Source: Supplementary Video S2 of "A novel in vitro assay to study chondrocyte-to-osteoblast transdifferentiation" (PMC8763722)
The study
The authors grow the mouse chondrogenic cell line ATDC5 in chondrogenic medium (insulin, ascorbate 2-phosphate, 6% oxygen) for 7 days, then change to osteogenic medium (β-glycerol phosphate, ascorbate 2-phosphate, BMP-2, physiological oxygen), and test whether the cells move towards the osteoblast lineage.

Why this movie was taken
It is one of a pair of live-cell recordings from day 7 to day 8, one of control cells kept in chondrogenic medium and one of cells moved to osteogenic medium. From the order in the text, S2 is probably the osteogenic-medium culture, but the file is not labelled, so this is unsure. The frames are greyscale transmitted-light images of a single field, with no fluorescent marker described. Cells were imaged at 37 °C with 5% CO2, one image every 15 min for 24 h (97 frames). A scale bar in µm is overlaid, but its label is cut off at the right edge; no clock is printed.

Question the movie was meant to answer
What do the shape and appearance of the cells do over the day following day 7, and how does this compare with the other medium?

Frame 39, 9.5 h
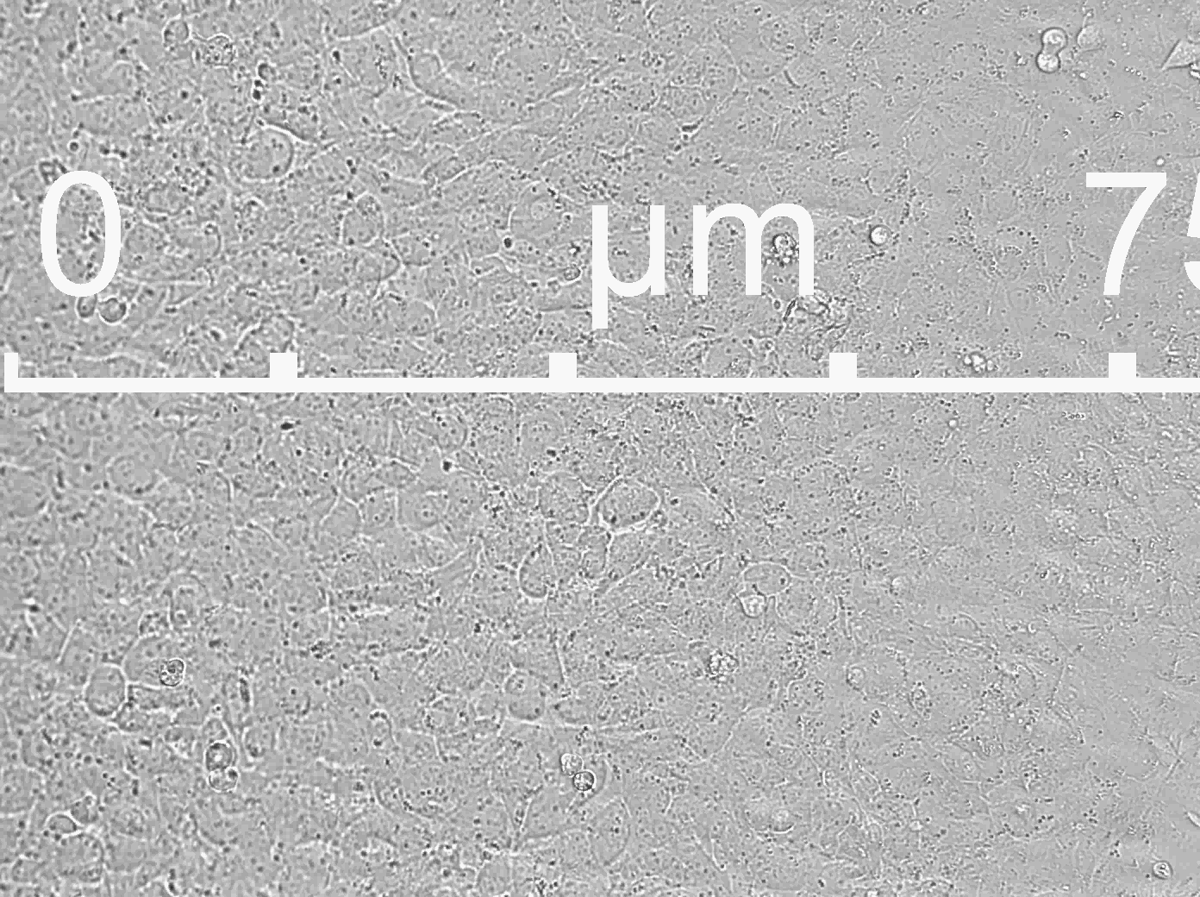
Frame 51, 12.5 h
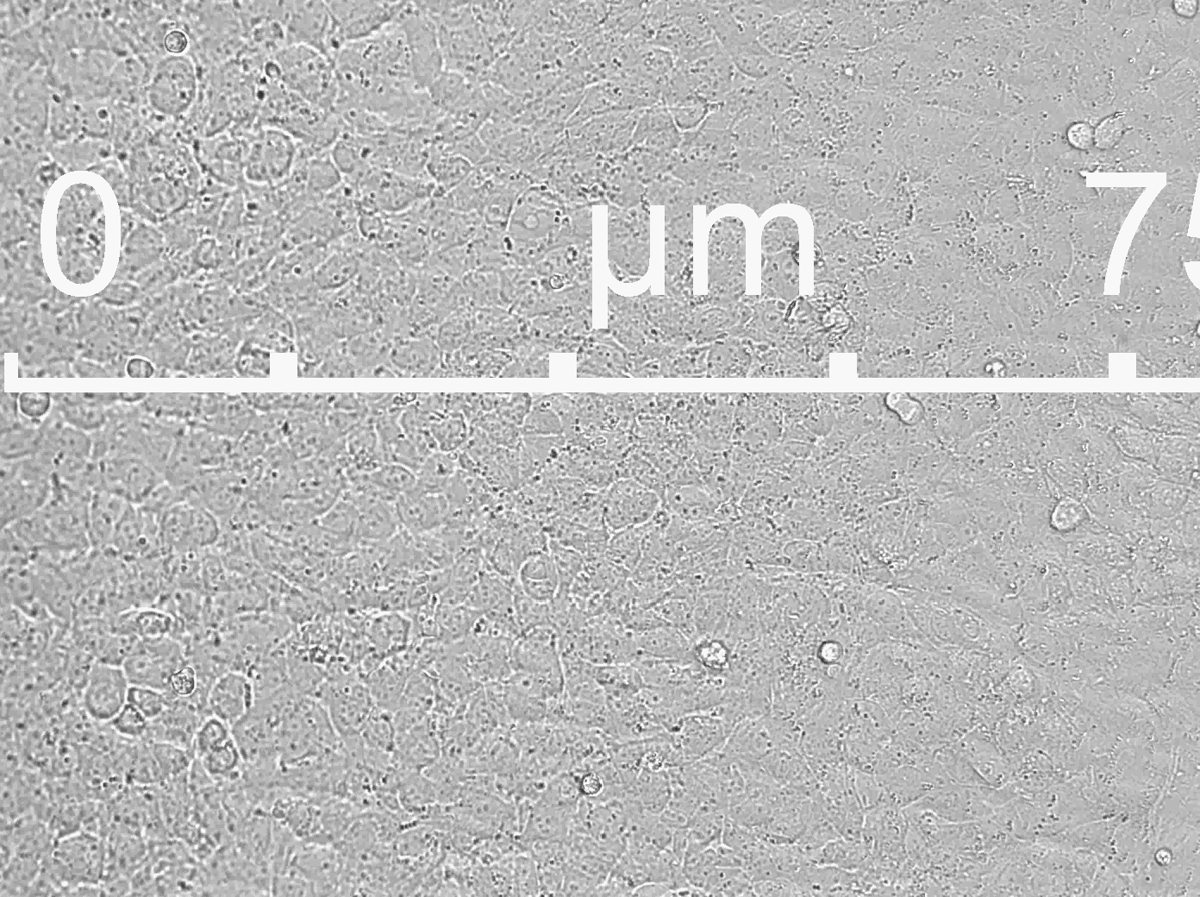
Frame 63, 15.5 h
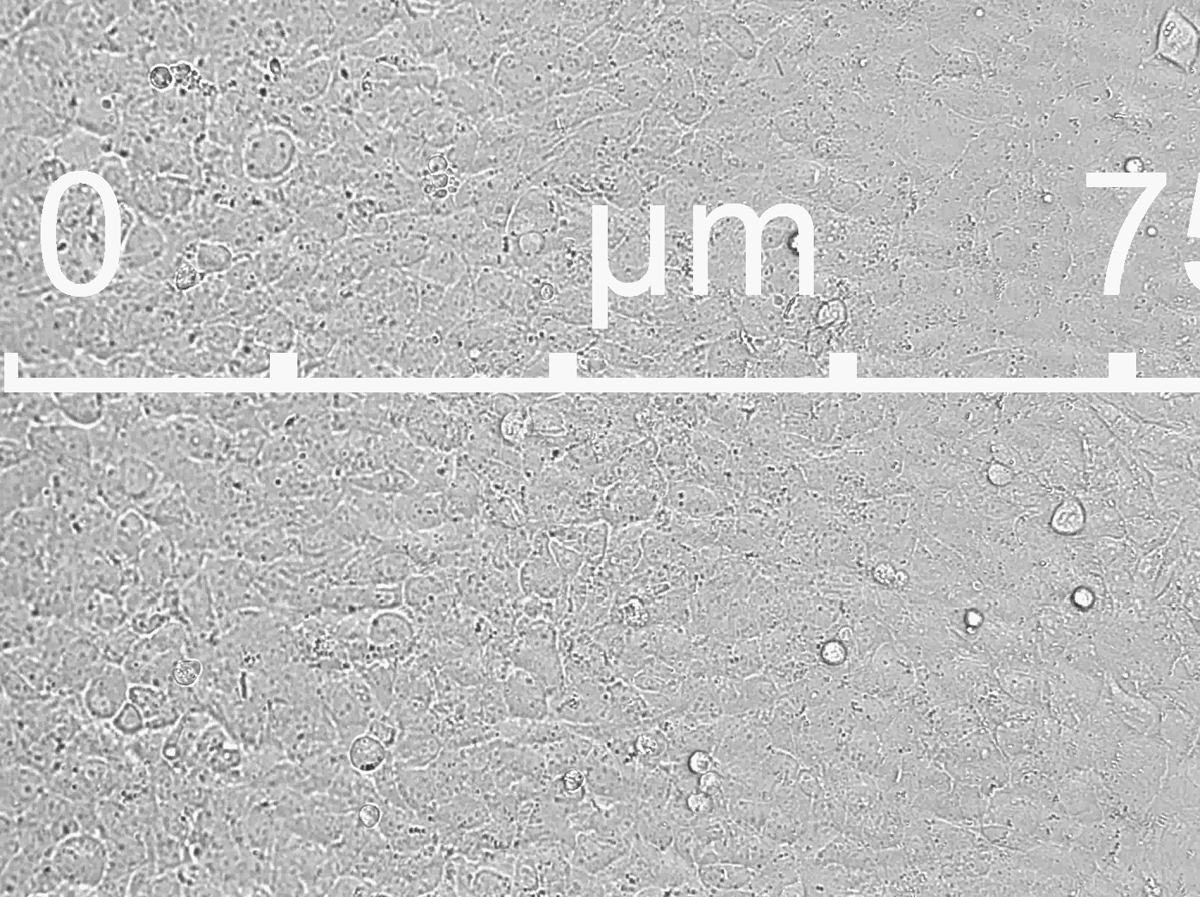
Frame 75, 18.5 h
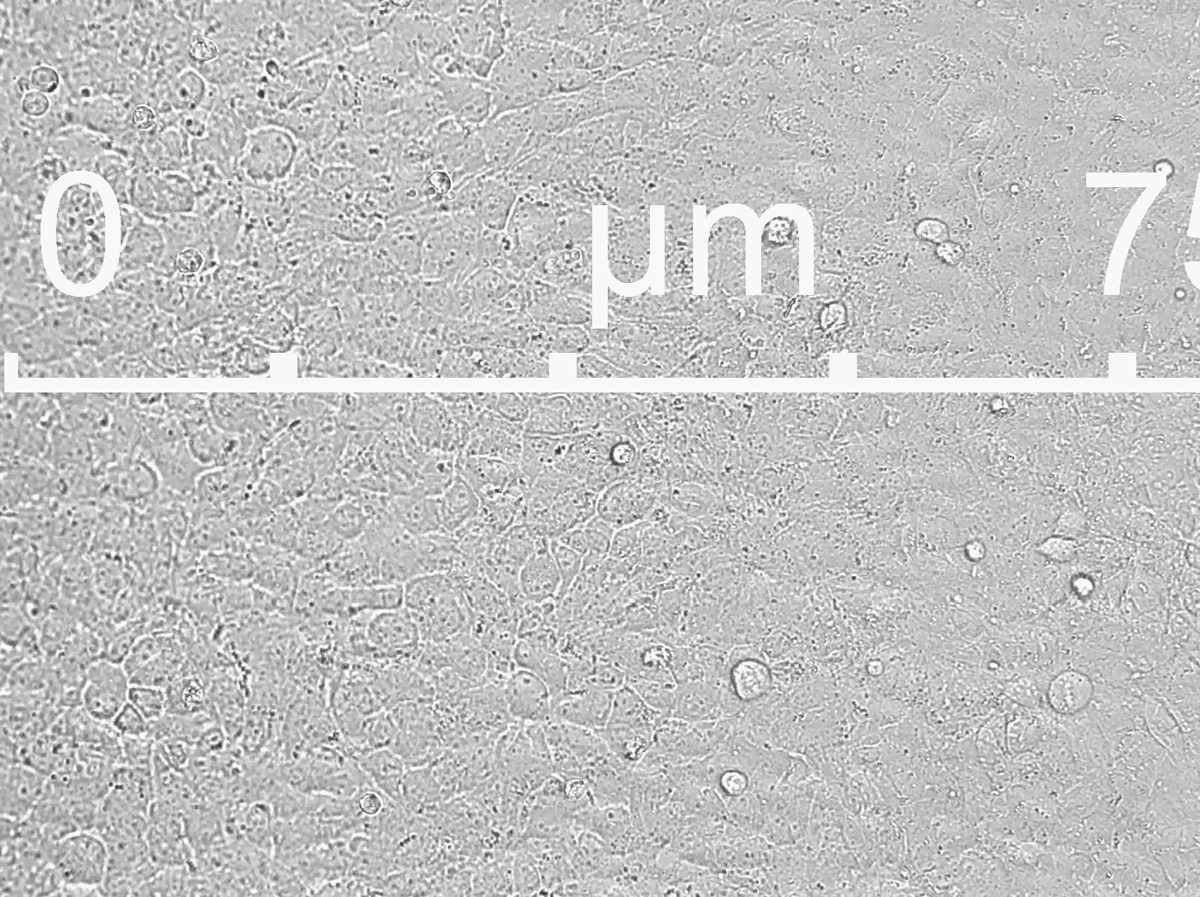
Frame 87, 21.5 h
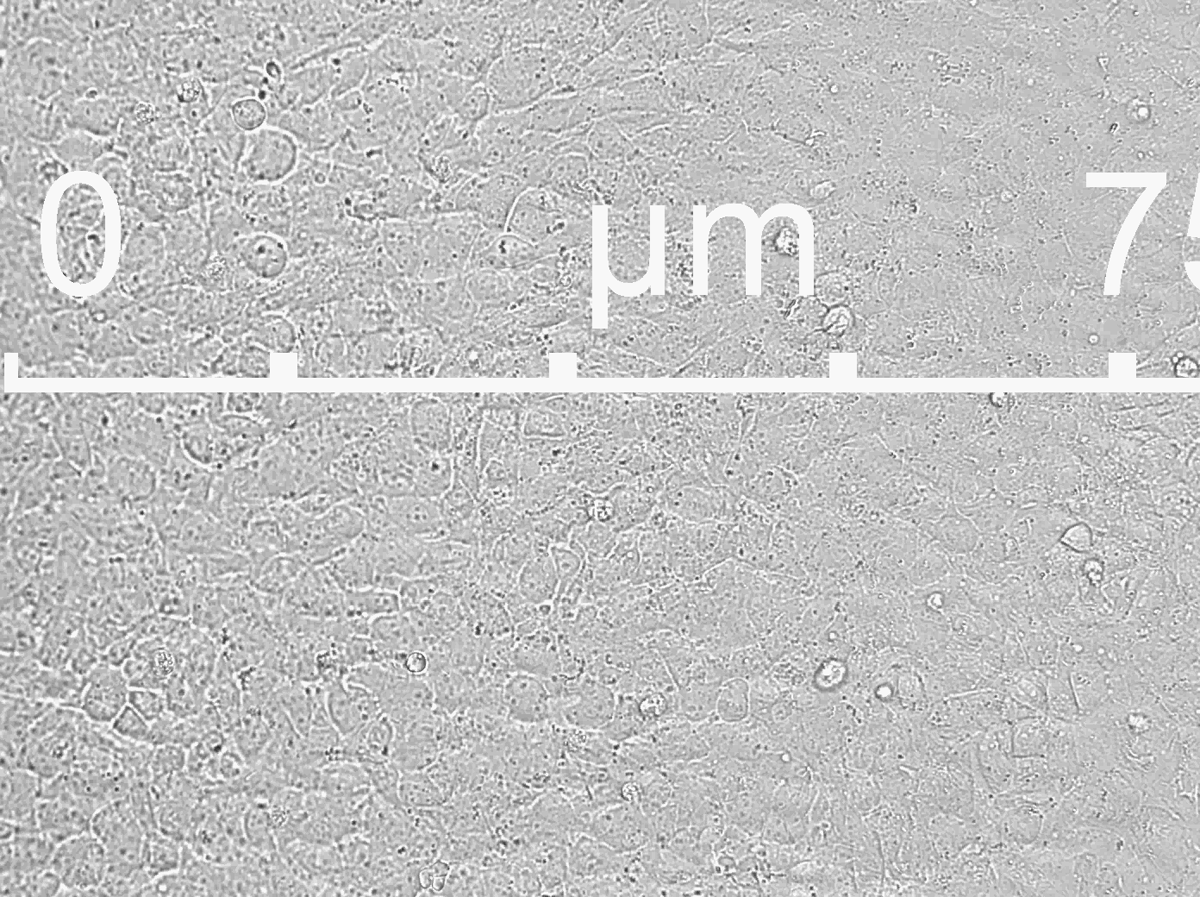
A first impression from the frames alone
A cell seems to stay raised for about seven hours before dividing, and its products then fail to flatten. Most cells here round, split and respread within one to two hours. In the contact sheets a raised, pale-rimmed cell occupies the same spot from about 10.2 h, earlier than the notes recorded, to 17.0 h. It then becomes fully round and two-lobed with unequal lobes at about 17.2 h. A raised angular body is still there from 18.5 to about 22.5 h. Known biology: delayed mitosis, unequal cytokinesis or slippage can leave slow-spreading or tetraploid products. Inference: this cell may be a defective or stressed mitosis, or a cell held off the substrate by matrix or crowding, rather than an ordinary slow division. The early raised cell and the later dividing cell could still be different cells.

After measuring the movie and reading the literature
Cell sits raised for hours, then divides normally
One cell lifted partly off a crowded cartilage-cell sheet for about six and a half hours while still pear-shaped, and only then rounded up and split into two cells, one of which settled slowly and the other of which settled, rose again and stayed partly outlined to the end.

What cannot be tested comes first: the movie has no DNA or adhesion marker, so the stage of the cell cycle and the cause of the raising are inferred.

The first reader saw a raised cell that seemed to wait seven hours before dividing, with products that did not flatten. The wait is real. One cell lifts out of the sheet at 9.5-9.75 h and holds its place to 17 h; its rim stands above all random sites in 30 of 30 frames and its centre moves only within about 8 by 17 pixels.

For most of that time it does not look mitotic. It is oval, triangular or teardrop-shaped, with shifting points, although a few early frames are nearly round. Only at 16.5-17 h does it become a bright, thick-rimmed sphere, and by 17.25 h it has cleaved. A contrasting case in the same movie stays a smooth sphere from frame 5 to 10 and then splits into three lobes; that is what a longer mitosis looks like here, in one example.

The products do flatten, but not cleanly. At fixed positions the upper daughter sinks to near background at frames 75-78, re-raises at 84-88 and remains faintly outlined to 24 h; the lower takes about 3 h. Three comparison divisions faded in about 0.75-1.75 h, though one of them also left sharp edges to the end. So the reader was right about one of two daughters late in the movie, and wrong that neither flattened. The angular body is first the lower daughter and later the upper one; a separate fragmented cell lies beside them. Unequal size at cleavage is confounded by height.

It is also rare: 1 of 8 S2 divisions with a visible start had more than 2 h of raising. Raising is not a sign of division either. In S1 three of three long-raised cells never divided, and an S2 neighbour rose and settled.

The best reading is a probably interphase cell with a poor foothold that later divided at ordinary speed. Adhesion loss in G2, hours before mitosis, is known, as are rounding after partial de-adhesion and uneven daughter respreading. The source paper reports no morphological difference between media and does not describe this behaviour in the text read or in any of its five figures. What is left is a single unlabelled case of low interest; a cell-cycle reporter with an adhesion marker would settle it.

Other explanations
1. Delayed or arrested mitosis from about 10 h (first reader's main idea): about 12%. For: raised throughout, near-round in some frames, division does follow, products spread slowly. Against: pointed shifting shape, then a distinct spherical stage of under an hour, two daughters. Decisive test (chromosome marker) cannot be run.
2. Defective or unequal cytokinesis, or slippage: about 7%. For: unequal apparent lobes at frame 70; one daughter re-raises (3.4 at frame 86, still 2.1 at 97). Against: two separate bodies, both near background at least once; the size difference follows height. Nuclei not countable.
3. Two different cells at one spot: about 3%. Against: 30 of 30 frames tracked within 8 by 17 px. A swap inside one 15-min gap cannot be strictly excluded.
4. G2-linked adhesion loss as the cause of raising: a sub-case of the best explanation, about 12% of all. For: precedent in HeLa and U2OS. Against: 7 of 8 S2 mothers with visible onset did not do it; raised S1 cells did not divide.
5. Dying cell: about 2%. Against: it divides and both daughters spread.
6. Focus artefact: about 1%. Against: signal persists 30 frames while random nearby sites stay low.
The rest is unassigned.

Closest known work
PMC6122981 (passages opened): nearest. Adhesion complex area falls in G2 and disassembly occurs several hours before mitosis. Same: loosened adhesion hours before division. Differs: synchronized HeLa and U2OS with adhesion markers; the passages read do not show a cell standing raised for 6.5 h. Left as new: one unlabelled ATDC5 cell visibly raised that long before an ordinary-looking division.
PMC10165398 (passages opened): interphase cells actively round after partial de-adhesion. Same: rounding without mitosis. Differs: enzyme-induced over minutes, HeLa.
PMC7614879 (passages opened): asymmetric respreading of daughters under oncogenic Ras; the Ras phenotype is mimicked by loss of cell-substrate adhesion during mitosis. Same: one daughter spreads later. Differs: MCF10A; rare in controls.
PMC9106588 and PMC10104879 (search abstracts only): adhesion loss at mitotic entry.
PMC8763722 (source, opened): does not report it.
Searches for ATDC5 or chondrocyte division in live imaging returned no matching title.

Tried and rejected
- Automatic ring detector and linker: 265 tracks in S2, 700 in S1, mostly texture of the left side; not usable as a census.
- Automated tracking of each daughter merged the two. Replaced by fixed, hand-placed positions against a local null. This went against my first reading that both daughters simply settle: the upper one re-raises and stays at or just above the null maximum to the end.
- Circularity as a separator of interphase and mitotic shape: overlaps (0.94-0.96 in several early frames vs 0.97-0.98), so the separation rests on brightness, rim and visible points.
- Scale: label cut off; reading the last tick as 750 um gives about 0.67 um/px and a cell about 21 um wide (inference, not used).
- Comparing media: one field each, files unlabelled; not attempted.

